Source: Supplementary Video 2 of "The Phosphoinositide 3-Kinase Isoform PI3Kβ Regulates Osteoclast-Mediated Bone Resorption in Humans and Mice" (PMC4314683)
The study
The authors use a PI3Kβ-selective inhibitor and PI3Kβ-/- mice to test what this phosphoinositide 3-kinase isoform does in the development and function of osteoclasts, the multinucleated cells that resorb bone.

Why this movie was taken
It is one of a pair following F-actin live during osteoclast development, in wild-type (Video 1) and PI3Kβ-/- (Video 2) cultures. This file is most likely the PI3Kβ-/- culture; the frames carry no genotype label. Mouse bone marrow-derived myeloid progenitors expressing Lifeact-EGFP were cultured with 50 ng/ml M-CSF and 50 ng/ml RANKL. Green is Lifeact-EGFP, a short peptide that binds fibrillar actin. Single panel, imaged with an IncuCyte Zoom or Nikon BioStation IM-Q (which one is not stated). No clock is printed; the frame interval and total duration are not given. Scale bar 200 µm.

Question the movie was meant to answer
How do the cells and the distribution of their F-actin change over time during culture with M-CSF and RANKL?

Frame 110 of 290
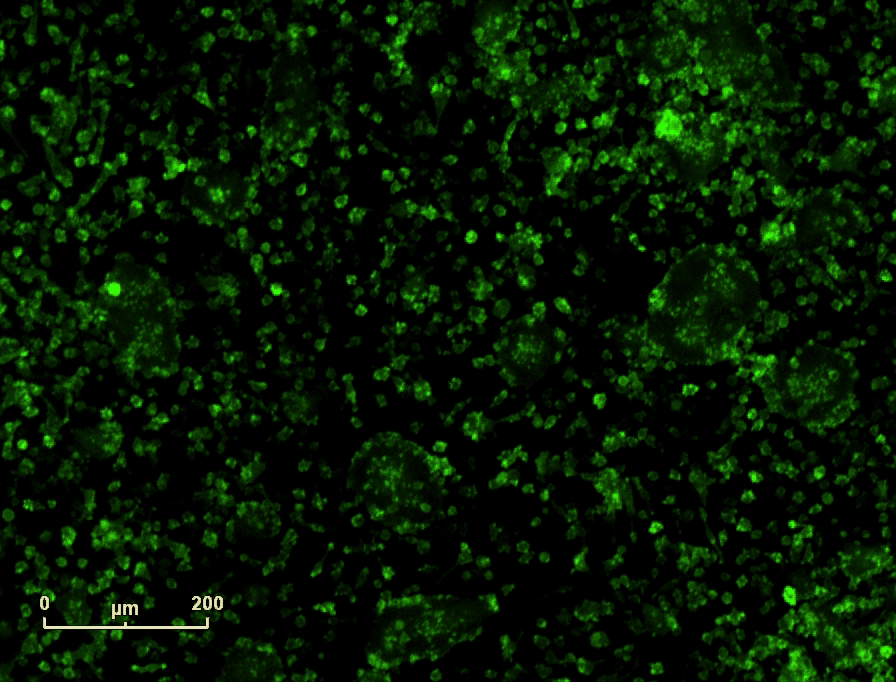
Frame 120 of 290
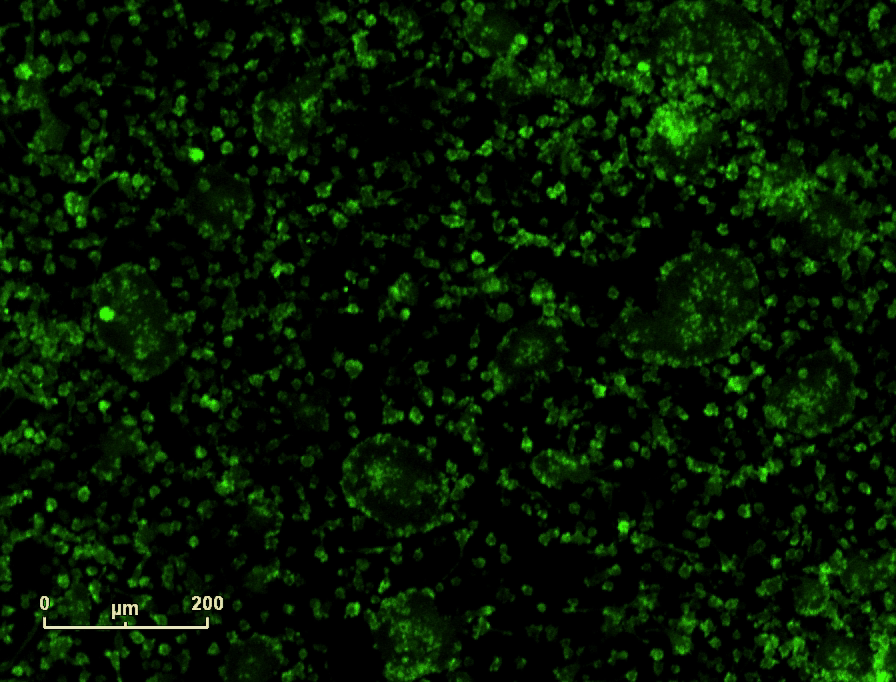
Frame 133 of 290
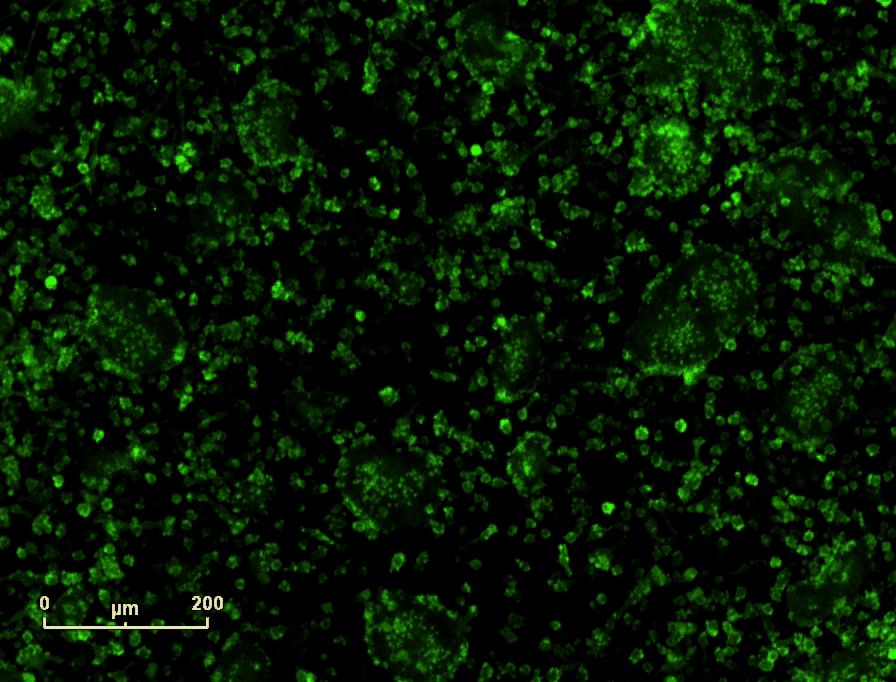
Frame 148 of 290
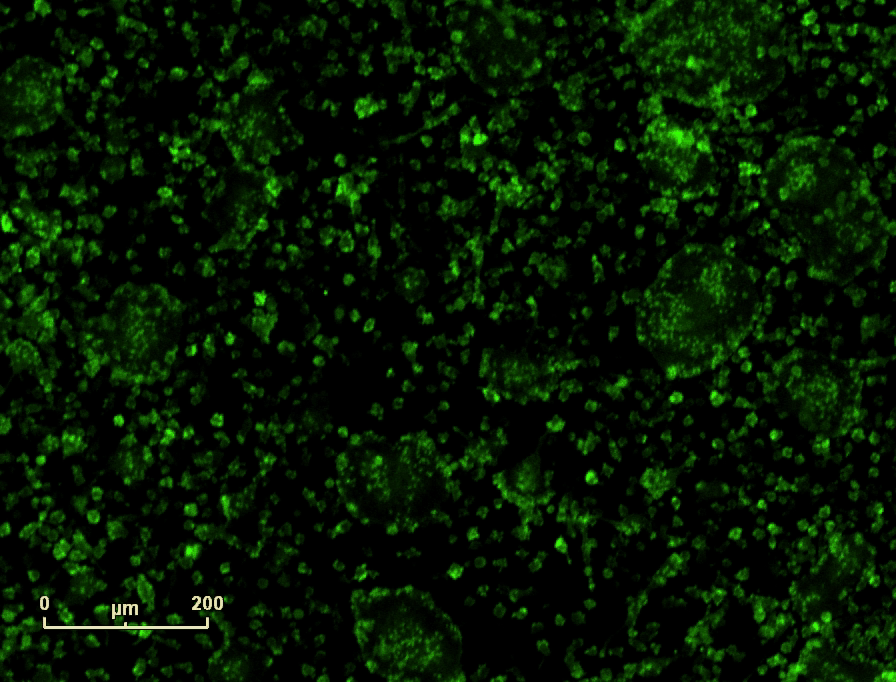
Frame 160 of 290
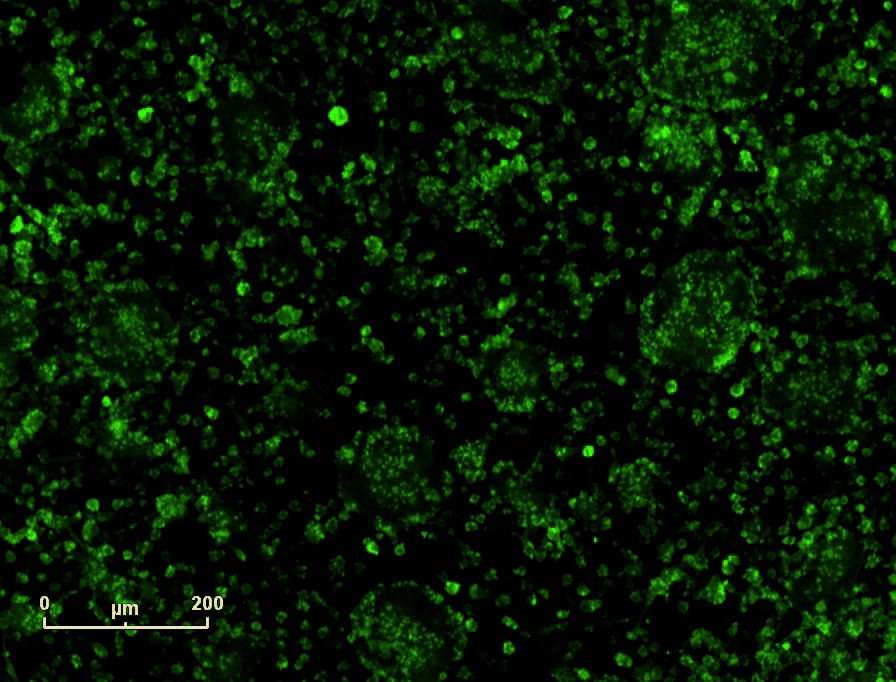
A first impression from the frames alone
Foci fill the interior and the fine margin degrades: maturation seems to run backwards. Seen: around frames 75-86 the giant holds a few dozen coarse, well-separated foci in a dim interior. Around frames 110-149 a fine dotted margin is at its best. From about frame 157 to 231 the interior fills with many closely packed foci, while the margin becomes coarser and gapped for long stretches, although a finer contour partly returns near frame 232. Known: in maturing osteoclasts on glass or plastic, podosomes usually leave the interior as the peripheral belt forms. Inference: podosome formation may continue or rise while sorting or selective interior disassembly fails. The defect would then be excess or unpatterned podosomes, not too few. Lifeact foci are not proven to be podosomes.

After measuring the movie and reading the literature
Giant cell gains actin dots, edge stays
In a culture that probably lacks PI3Kβ, one giant bone-eating cell roughly doubles its number of inner actin dots and never forms the usual actin ring, but its dotted edge does not measurably break down, so it looks held at an early stage and not running backwards.

First, what could not be tested: the claim that sorting or clearance of the interior fails needs focus lifetimes, a podosome marker and several area-matched controls. None was available; adjacent frames correlate at only 0.20-0.25. One comparison also came out against it: scored relative to each cell's own brightness, the single belt-less wild-type giant rises as much (6.7 to 9.6) as the target (6.7 to about 9.5).

As osteoclasts mature on glass or plastic, podosomes pass from scattered dots to clusters, rings and a peripheral belt. The question was whether one giant in the probable PI3Kβ-/- movie runs this in reverse.

Half of the observation is in the pixels. With this one cell outlined by hand on 14 frames, interior foci climb from 44 at frame 86 to 120 at frame 149, then hold at 97-117 through frame 232. Absolute density roughly doubles and survives blurring, while single cells keep the same brightness. But the number rises while the dotted edge is at its best. Afterwards it does not rise; the cell shrinks by 16-25%, packing foci closer. With own-brightness thresholds the late interior is no denser than at frames 105-120.

The other half is not confirmed. On hand outlines, rim focus density, brightness and occupancy are as high after frame 157 as before. Against that, a less reliable automatic mask shows rim brightness falling, and single late frames show coarse patches and gaps. No belt was ever built, so none was lost.

All four giants tracked gain density early, but two of four later fall back. In the probable wild-type movie many giants build bright belts. One that did not keeps a dotted look for about 150 frames, sparser by absolute threshold. One belt-bearing wild-type giant develops faint interior patches late, mainly near its edge.

The simplest description is a cell held before belt formation. Podosomes multiplying into clusters is the published forward step before rings and belts, so filling is not reversal. The cause is untested: genotype is inferred, there is one culture of each kind, and a 1.22 µm pixel cannot resolve 0.75 µm core spacing.

The source paper already reports the end state, no ring and patchy or dispersed Lifeact, with fixed-cell ring counts in Figure 6. What is left as new is the time course in one cell. Myo9b, Src and Tubb6 losses also disrupt belts. This is a modest kinetic detail of a known kind of defect.

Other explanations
1. Excess formation with failed sorting or interior clearance, as first proposed (about 10%). The tests it needs could not be run: focus lifetime (adjacent frames barely correlate), a podosome marker, and area-matched giants in several cultures. FOR: foci are denser than in 1 belt-less wild-type giant by absolute threshold; belt-bearing wild-type centres are nearly empty. AGAINST: with own-mean thresholds the wild-type giant rises identically, 6.7→9.6 against 6.7→about 9.5; the count stops rising at f149; 2 of 4 giants fall back.
2. Maturation running backwards (about 5%). FOR: coarse rim in single late frames, and the automatic-mask fall in rim brightness. AGAINST: hand-outline rim density, brightness and occupancy do not fall, and no belt existed to lose.
3. Contraction packing a constant set of foci: explains much of the density step after f149 (area down about 16-25%), but not the count rise while the cell grew.
4. Focus, bleaching, contrast, compression: mostly excluded. General dimming begins only after about f245.
5. Fusion, or mononuclear cells lying over the giant: bright blobs are visible at f189-193; fusion was not separated and may supply part of the early growth.
6. Normal late behaviour: partly. Interior patches appear in 1 belt-bearing wild-type giant by f200-250, up to 9.3 per 1000 px² near the edge and 0.4-2.8 nearer the centre, against 15-20 in the target.

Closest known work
Nearest: PMC4314683 (source; opened). Same movie, same ring-less, patchy or dispersed actin. Left as new: only the time course, a rise to f149 and a plateau in 1 cell.
PMC1779809 (opened): normal order of individual podosomes, clusters, rings, belt, with podosomes multiplying into clusters. Same early direction; differs in being normal cells at high resolution in which the sequence completes.
PMC3900720 (opened): Myo9b knockdown gives fewer peripheral belts and more internal rings and F-actin patches through Rho. Similar end pattern; different gene, fixed cells.
PMC8639228 (opened): Tubb6 loss gives abnormal belts and podosome life of 3.31 against 2.5 min. Same class of defect; different gene and scale.
PMC8196221 (opened): src-/- osteoclasts fail to form belts.
PMC5070766 (opened): PSTPIP1/2, SHIP and PI(3,4,5)P3 in podosome turnover, half-life 2-4 min; no interior filling in the passages read.
Pyk2-/- (PMC2064627), known here only by its cited title on defective podosome organization, was not in the open collection: untested lead.

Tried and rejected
The automatic giant mask merges a neighbour at about f110 and under-fills late; hand outlines on 14 frames, polygons drawn by eye by one person and not blinded, carry the main numbers, and the two disagree on mean rim brightness. The first segmentation run and the combined wild-type/blur run gave no output and were redone in lighter form. Nearest-neighbour spacing is flat at 5-6 px, near the detector's limit, so it is not evidence. Lifetime analysis was abandoned. Segmentation inside wild-type belts gave no output, so hand-placed discs in one belted giant replaced it. The wild-type belt-less giant dims and lies at the frame edge, and its late mask is smaller, so its late values are weak in both directions. No statistical test is claimed. In this second check no new measurement was run; a check and 25 values left out before (own-mean thresholds) are now reported and lowered the claim.

